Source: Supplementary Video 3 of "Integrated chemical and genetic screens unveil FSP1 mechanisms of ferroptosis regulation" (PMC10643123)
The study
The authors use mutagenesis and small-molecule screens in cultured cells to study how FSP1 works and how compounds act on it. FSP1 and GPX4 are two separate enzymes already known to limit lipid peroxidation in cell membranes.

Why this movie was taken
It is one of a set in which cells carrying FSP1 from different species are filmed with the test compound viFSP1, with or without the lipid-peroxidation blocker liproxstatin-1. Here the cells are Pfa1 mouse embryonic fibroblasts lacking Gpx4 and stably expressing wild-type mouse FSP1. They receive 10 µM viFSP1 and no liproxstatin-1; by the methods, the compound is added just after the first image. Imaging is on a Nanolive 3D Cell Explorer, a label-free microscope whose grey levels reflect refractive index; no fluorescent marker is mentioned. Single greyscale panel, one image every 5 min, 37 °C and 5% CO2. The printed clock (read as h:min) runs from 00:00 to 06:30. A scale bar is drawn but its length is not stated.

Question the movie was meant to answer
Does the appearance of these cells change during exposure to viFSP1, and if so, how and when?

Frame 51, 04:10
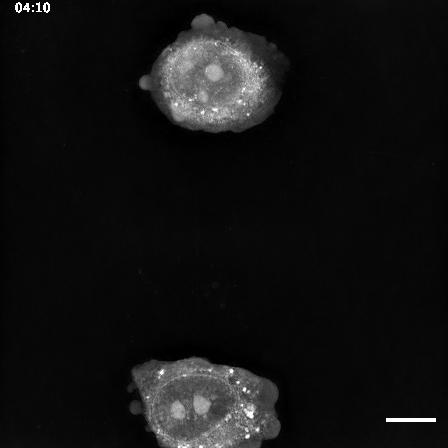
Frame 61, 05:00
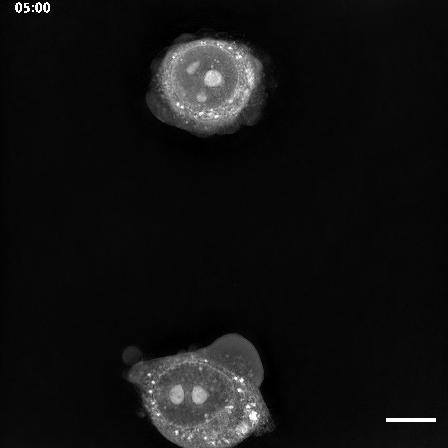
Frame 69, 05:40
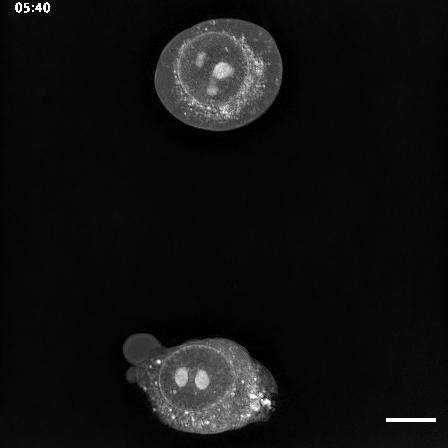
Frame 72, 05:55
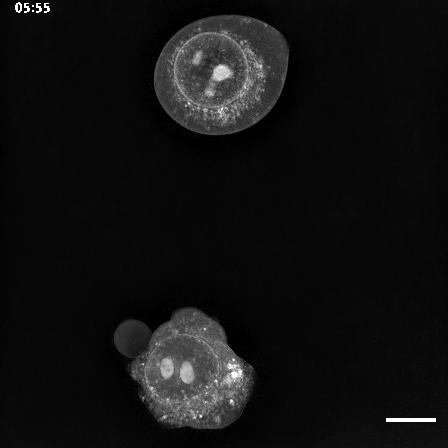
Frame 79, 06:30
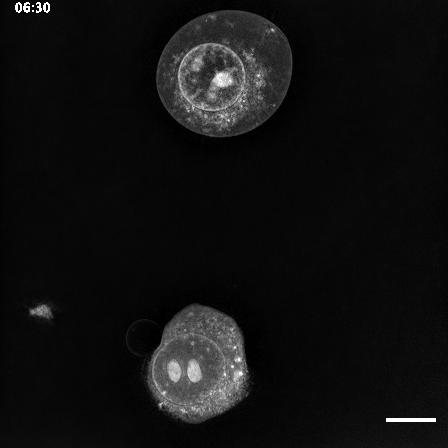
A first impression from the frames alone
Nuclear volume uncouples from cell volume: the nucleus shrinks while the cytoplasm stays swollen. Seen: nucleus and cytoplasm first dim together as the cell swells. Chromatin then clumps while the nucleus is largest, spaces between clumps darken, the border brightens, and the nucleus shrinks although the cell does not. Known: in healthy cells nuclear and cell volume usually scale together through colloid osmotic balance. Inference: beyond ion-driven chromatin condensation, nuclear proteins or RNA may escape through a failing nuclear pore barrier or envelope, deflating the nucleus while the plasma membrane still holds proteins. Nuclear barrier loss could thus precede gross plasma membrane rupture.

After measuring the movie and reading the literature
Dying cell's nucleus shrinks while cell stays swollen
In one poisoned mouse cell that balloons as it dies, the nucleus at first swells only slightly, its contents then clump, and within about 35 minutes its outline shrinks by a fifth while the cell around it stays fully swollen; why it shrinks cannot be told from this film.

What decides the cause, a nuclear reporter and an impermeant dye, is absent from these label-free films. The shrinkage is seen; its mechanism is untested.

A fibroblast dying after loss of both ferroptosis defences rounds up, blebs, then balloons. In the upper cell of the main movie, one of two cells there, the nuclear outline grows modestly from 3852 px (frame 66) to 4215 px (frames 71-72) while the cell outline grows 27%. The nucleus then contracts to 3359 px by frame 79, a fifth of its area in 35 minutes, while the cell gains another 4%. Two segmentation methods agree on the contraction. Interchromatin contrast, flat until frame 70, rises at frames 71-72, so clumping comes just before contraction. Both axes shorten equally and the rim does not blur, arguing against tilt or a slipping plane. Uncoupling in fact starts earlier, because the nucleus swells much less than the cell. Against a simple uniform contraction, the nucleoli move apart rather than together.

Late shrinkage also appears in three fitted human-FSP1 nuclei, by roughly 7-20%, the largest confounded by a change of plane. A cut-off rat cell looks similar by eye, whereas another rat nucleus is still growing when filming stops. No chicken cell reaches this stage, and the main liproxstatin-protected mouse cell does not balloon. A cell outline measured as still swollen exists only for the one mouse cell.

The proposed nuclear barrier loss is not established. A rough index, grey level times area^1.5, falls 21% in the nucleus and 6% in the cytoplasm, but by its fluid level the cytosol loses 17%, and the index is not conserved at frames 65-67. Squeezing out the lost volume at gap brightness would explain about 16% (inference). Nuclear gaps and cytosol dim in step. In the human right cell, contraction coincides with the cytosol emptying. Of two cells whose timing could be examined, none shows the nucleus leaking first. Chromatin condensation with passive fluid expulsion is the simplest account, perhaps alongside a plasma membrane already leaking.

The source paper cites these videos with Extended Data Fig. 5b, a viability plot, and neither that figure nor Fig. 4, the text passages read or the peer review file describes nuclear size; Supplementary Figs 1-2 were not opened. The nearest paper opened covers osmotic coupling and cites saturating nuclear swelling. What remains new is a timed order of clumping then contraction in one ferroptotic cell: a new case of a known kind.

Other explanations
1. Nuclear barrier loss before plasma-membrane failure (reader's inference). Probability 0.08. Timing could be examined in 2 cells; 0 of 2 show a nuclear leak ahead of cytosol loss. For: nuclear index -21% versus cytoplasmic mean index -6%; cytosol stays above background while the neighbour's bleb empties at f72-74. Against: by the fluid level instead, cytosol falls 17% too (5.51 to 4.60e7) and keeps dimming at nearly constant cell area; gaps and cytosol dim in step; in the human right cell shrinkage (f76-79) coincides with cytosol emptying (crescent median 44, 38, 26; background about 14-20); rim shows no visible break.
2. Plasma membrane already leaking macromolecules, nuclear shrinkage secondary. Probability 0.3, may coexist with the best explanation. For: the cytosol decline just given; swelling plateaus as shrinkage starts; human nuclei shrink in near-empty cytosol. Against: mean cytoplasmic index falls only 6%, main cell not emptied.
3. Reorientation or change of plane. Probability 0.1 in the main cell, higher in the human left cell. For: nucleoli shift. Against: both axes shrink equally, rim not blurred, cell outline unchanged.
4. Drift, display rescaling, segmentation: under 0.02.

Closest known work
Nearest opened: PMC10850064, N2FXm nuclear and cell volume in living mammalian cells. Same: osmotic nuclear-cell coupling; it cites Finan et al. that nuclear swelling saturates in hypo-osmotic shock while the cell swells on, which already covers the f66-72 phase. Differs: no dying cells, no contraction inside a swollen cell in passages read. What is left as new: only the timed order clumping, then nuclear contraction at near-constant cell area, in one ferroptotic cell.
PMC10987646 (opened): NINJ1 in ferroptosis, DRAQ7 entry and release of nuclear proteins; nuclear volume not in passages read.
PMC10657445 (opened): NINJ1 activated by swelling; no nuclear shrinkage passage found.
Abstract only: PMC12389070, review saying ferroptotic nuclei are of normal size without condensation or margination, at odds with this terminal stage; PMC9410708, osmotic nuclear size model in yeast; PMC11661296, nuclear deformation in osmotic shock or necrosis; PMC4614995, nuclear envelope topography in necrosis.
Nine searches returned no paper whose title or abstract measures this. Nuclear condensation after oncotic swelling is textbook knowledge.

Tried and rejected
- Nuclear contours before f66: every method catches blebs or cell edge; no early nuclear size claimed.
- First path tracker on human and rat cells cut off parts of nuclei; ellipse fits used for human cells. These are noisy too: right cell f75 repeats disagree (2963, 3213), left cell dips at f65 (3171), centre cell unstable before f66.
- Outline of the human centre cell fails from about f72 when cytosol drops below threshold; its cell area and late cytosol values not used.
- Nucleolar spacing as a test of uniform contraction came out against it.
- Mass index: not conserved when it should be (f65-67) and changes its answer with the cytosol measure (-6% by mean, -17% by fluid level); used only as a rough guide.
- Dating barrier loss from nuclear versus cytosol fluid level: the two fall together, so no event could be dated.

